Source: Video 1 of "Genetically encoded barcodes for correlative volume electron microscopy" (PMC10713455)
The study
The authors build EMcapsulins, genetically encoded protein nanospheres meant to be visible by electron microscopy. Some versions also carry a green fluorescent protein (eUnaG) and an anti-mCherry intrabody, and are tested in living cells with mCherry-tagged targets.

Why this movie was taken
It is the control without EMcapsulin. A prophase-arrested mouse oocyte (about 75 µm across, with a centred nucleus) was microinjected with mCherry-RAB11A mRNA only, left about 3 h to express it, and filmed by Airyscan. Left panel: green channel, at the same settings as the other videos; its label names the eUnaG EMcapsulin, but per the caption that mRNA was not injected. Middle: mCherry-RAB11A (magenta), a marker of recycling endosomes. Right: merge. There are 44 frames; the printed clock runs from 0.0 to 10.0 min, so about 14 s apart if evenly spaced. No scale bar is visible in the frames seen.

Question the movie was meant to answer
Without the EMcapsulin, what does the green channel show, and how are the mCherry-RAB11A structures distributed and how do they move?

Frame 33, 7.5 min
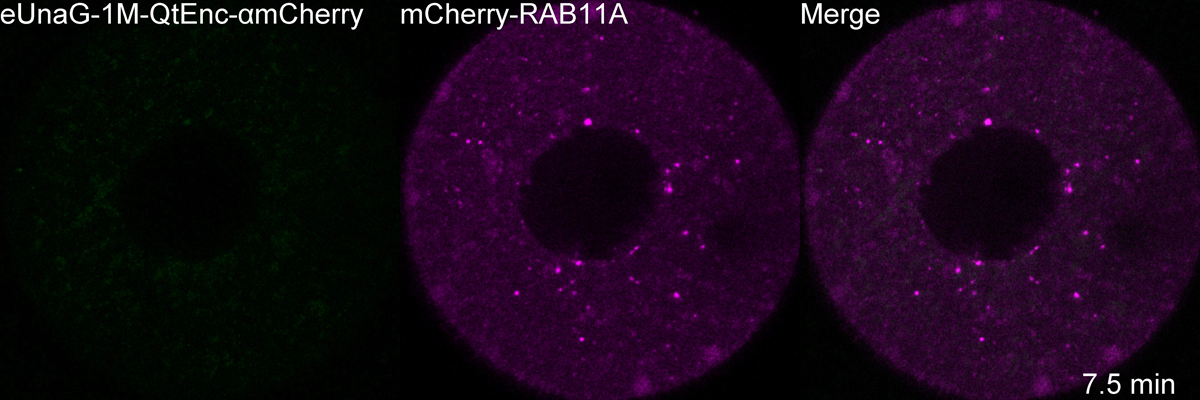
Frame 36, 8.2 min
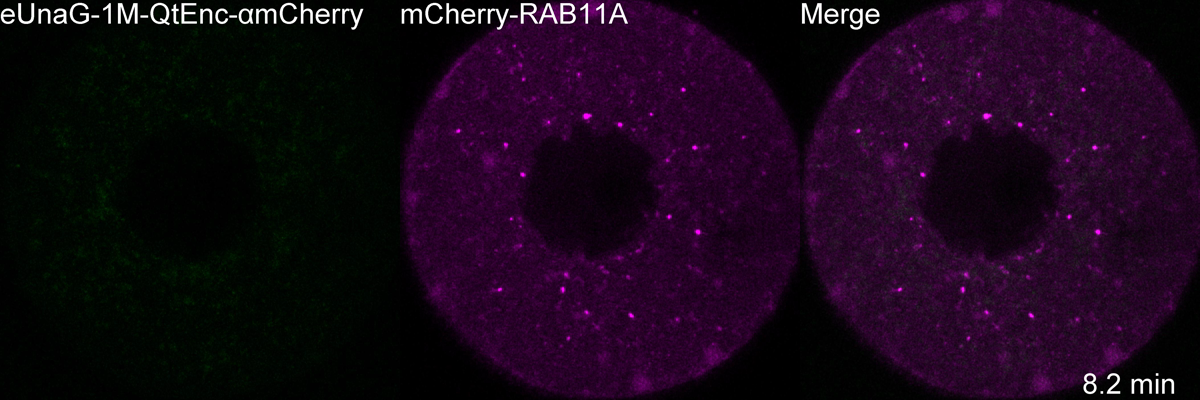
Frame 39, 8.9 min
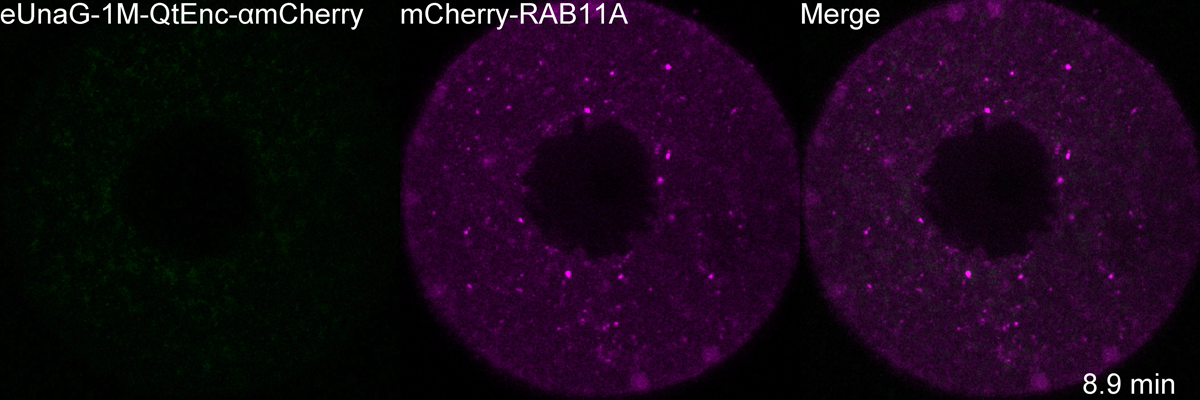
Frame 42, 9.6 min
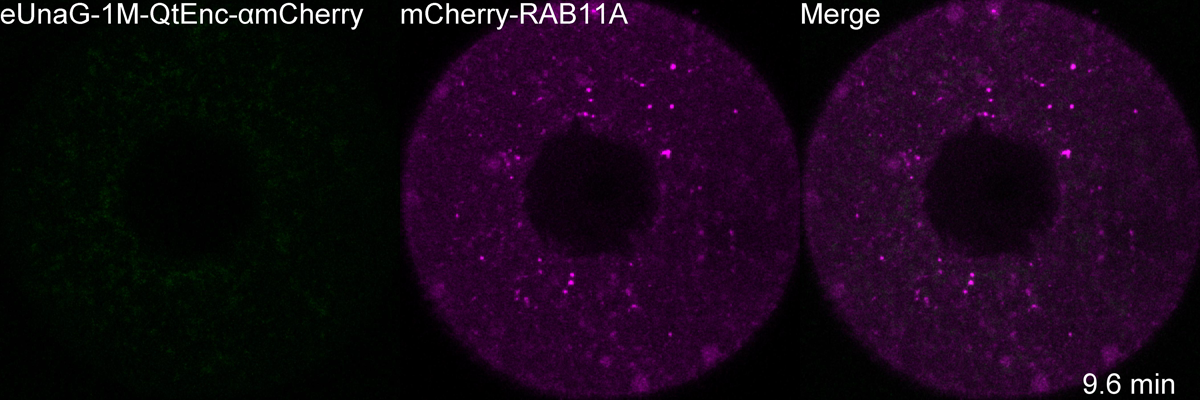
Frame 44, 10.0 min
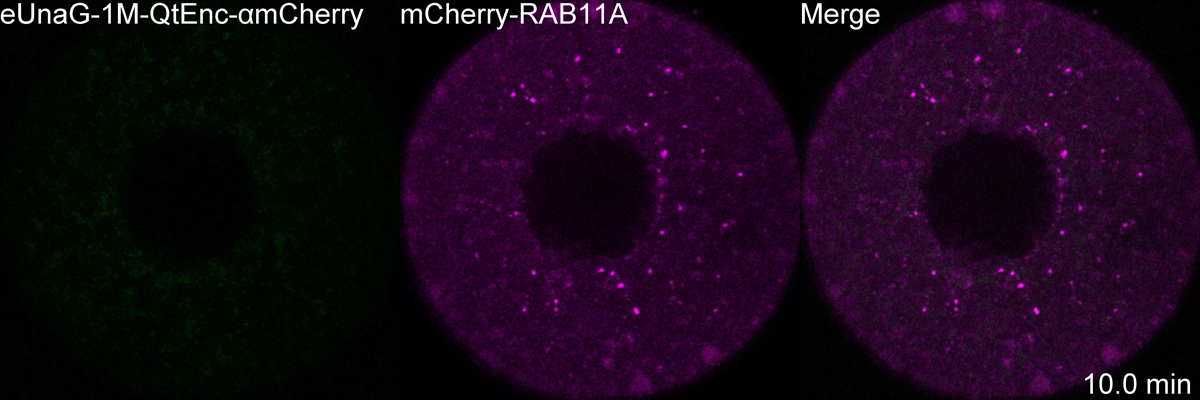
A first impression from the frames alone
A narrow nuclear finger holds its place for over a minute beside a resident RAB11A endosome, then becomes a peak and blunts as the endosomes leave. Seen: a lobe roughly 2 µm wide appears at the pole by 8.2–8.4 min, stays at almost the same point to 9.3 min, becomes a pointed peak at 9.6 min next to a short row of puncta running away from the nucleus, and is blunt at 10.0 min when the polar endosomes have gone. Most other envelope dents are inward and shift within a minute. Known from other work: actin-based stirring agitates the oocyte nucleus and microtubules damp it, which predicts random pushing rather than a fixed outward spike. Inference: a point force may pull the envelope outward, for example motors on a track that also holds the endosomes. The endosome sits about 1.5 µm to the side of the tip, so direct contact is not shown. This is one event.

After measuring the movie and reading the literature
A nuclear bump beside an endosome looks ordinary
In a resting mouse egg cell, one 2 µm bump on the nucleus stayed put for about a minute and a half beside a bright endosome, but bumps lasting as long were measured in all four comparison movies and none of the five movies showed bumps gathering near endosomes, so nothing here shows that the endosome pulls on the nucleus.

What could not be tested comes first: one optical plane every 14 s, with no envelope, actin or microtubule marker and no drugs, cannot identify a force on the nucleus or exclude a fold tilting through focus.

What is seen is a dark nucleus whose edge carries lobes and dents throughout. The lobe chosen by the first reader is real: for seven consecutive frames, 8.2-9.6 min, a projection about 2 µm wide stands at the upper pole, sharpens, and has flattened by 10.0 min. How far it moved outward is less certain. The tip is 2.4 µm beyond the edge of frame 35, but about 0.5 µm is motion of the whole nucleus, and it exceeds the frame 31 envelope by only about 0.65 µm; inward flanks supply more than half of its early height.

The endosome beside it arrived by frame 32, a minute before any finger, over a nearly smooth envelope. Lobes of at least the same duration occur in four of four other movies, longer in three and taller in three. In its own movie the longer lobes lie on the right and the partly blurred lower edge, and the finger is the longest listed in the sharp upper half, so 'ordinary' is a likely reading rather than a proof.

A point pull shared with endosomes predicts outward peaks near endosomes. Rotating their positions around the nucleus gives no enrichment under several definitions here, and none in any of five movies; peaks are slightly rarer near vesicles, perhaps partly from halo bias.

Tip and endosome do rise and fall together (r=0.84 after removing nuclear motion, seven frames, post hoc). But vesicle and envelope steps correlate weakly in five of five movies (r=0.23-0.27), and here without the finger region (r=0.22). At 1.5-4 µm from the edge all five remain positive, Video 3 only marginally; closest to the edge Videos 3 and 5 are not clear; further out a weaker correlation remains in three of five. Shared movement is supported; its cause, direction and range are not.

The source paper uses these oocytes for colocalisation and endosome size and speed (Supplementary Fig. 4); nuclear shape is absent from the passages read. The nearest opened paper, PMC9424315, already shows stirring forces making the mouse oocyte nuclear membrane fluctuate and pressed vesicles indenting it. A 2019 paper on these fluctuations was not opened and may contain such lobes. The event is best filed as a new case of a known kind, with the co-movement a modest, preliminary addition.

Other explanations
1. Point pulling force on a track shared with endosomes (first reader): about 8%. For: narrow pointed tip, row of puncta, tip-endosome co-movement, and no longer lobe in the sharp upper half. Against: no enrichment of lobes near puncta in 0 of 5 movies showing it; endosome beside, not in line; it was there a minute before any finger; co-movement is general. Pooled tests cannot exclude it for this one event; no track, motor or drug was imaged.

2. Fold or ridge drifting or tilting through the focal plane: about 18%. For: single plane, slightly filled interior, nuclear cross-section varying by about 15%, only about 0.65 µm beyond the frame 31 envelope. Against: fixed x, smooth growth and decay. Needs 3D.

3. Ridge between two inward dents: a contributor rather than an exclusive rival. More than half of early height; by frames 41-42 the left flank is nearly level while the tip still stands out.

4. Display, noise or duplicated-frame artefact: under 2%. Seven consecutive frames, no duplicates.

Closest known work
Nearest opened: PMC9424315 (passages). Mouse oocytes: actin-based cytoplasmic stirring agitates the nucleus with stochastic kicks, giving nuclear-membrane fluctuations and invaginations; vesicles pushed onto the membrane by optical trap induce comparable invaginations with forces of the order of 10 pN; microtubules damp. Same: cell type, fluctuating envelope, vesicles as mechanical agents. Left as new: at most, that outward lobes can last over a minute, and a weak vesicle-envelope co-movement; neither appears in the passages read.

PMC7054987 (passages opened): actin from Rab11a vesicles makes the activity gradient that centres the nucleus. Differs: centring, not local shape.

PMC10338514 (passages opened): inward nuclear fluctuations in cultured cells, longer lived towards envelope breakdown. Opposite sign, other cell.

PMC7028370 (abstract only): starfish oocyte actin spikes protrude nuclear membranes at breakdown. Different stage and species.

Almonacid 2019, Dev Cell, on active nuclear-envelope fluctuations in oocytes: a reference only; a search did not return it and it was not opened. By title it is closest and may already show such lobes.

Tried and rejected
- Enrichment of outward peaks near puncta: all spots, brightest third, 4-16 px annulus, upper half, with and without frames 36-44, constant and per-frame rotations: none enriched; 0 of 5 movies.
- Pure ridge-between-dents: not the sole cause in frames 41-42, but the net advance shrinks from 2.4 to about 0.65 µm if frame 31 is the reference.
- Tip-endosome correlation as evidence of a tether: rejected, because similar co-movement occurs away from the finger and in every movie.
- Halo bias as the source of co-movement: tested at 8-22 px; persists in 5 of 5 (0.23, 0.19, 0.22, 0.16, 0.13 for Videos 1, 2, 4, 5, 3), marginal in Video 3. The deficit of peaks near puncta may itself be partly halo bias.
- Not run: a time-shuffled null, a velocity-field measurement separating flow from vesicle motion, any 3D or drug test. The call budget is used up, and the last two need new data.
- Limits: fuzzy lower edge; Video 3 bright bodies; Video 4 changing brightness; linking only accepts steps up to 7 px; rotated nulls are autocorrelated, so p values are rough. A check returned nothing and was rerun as a check.

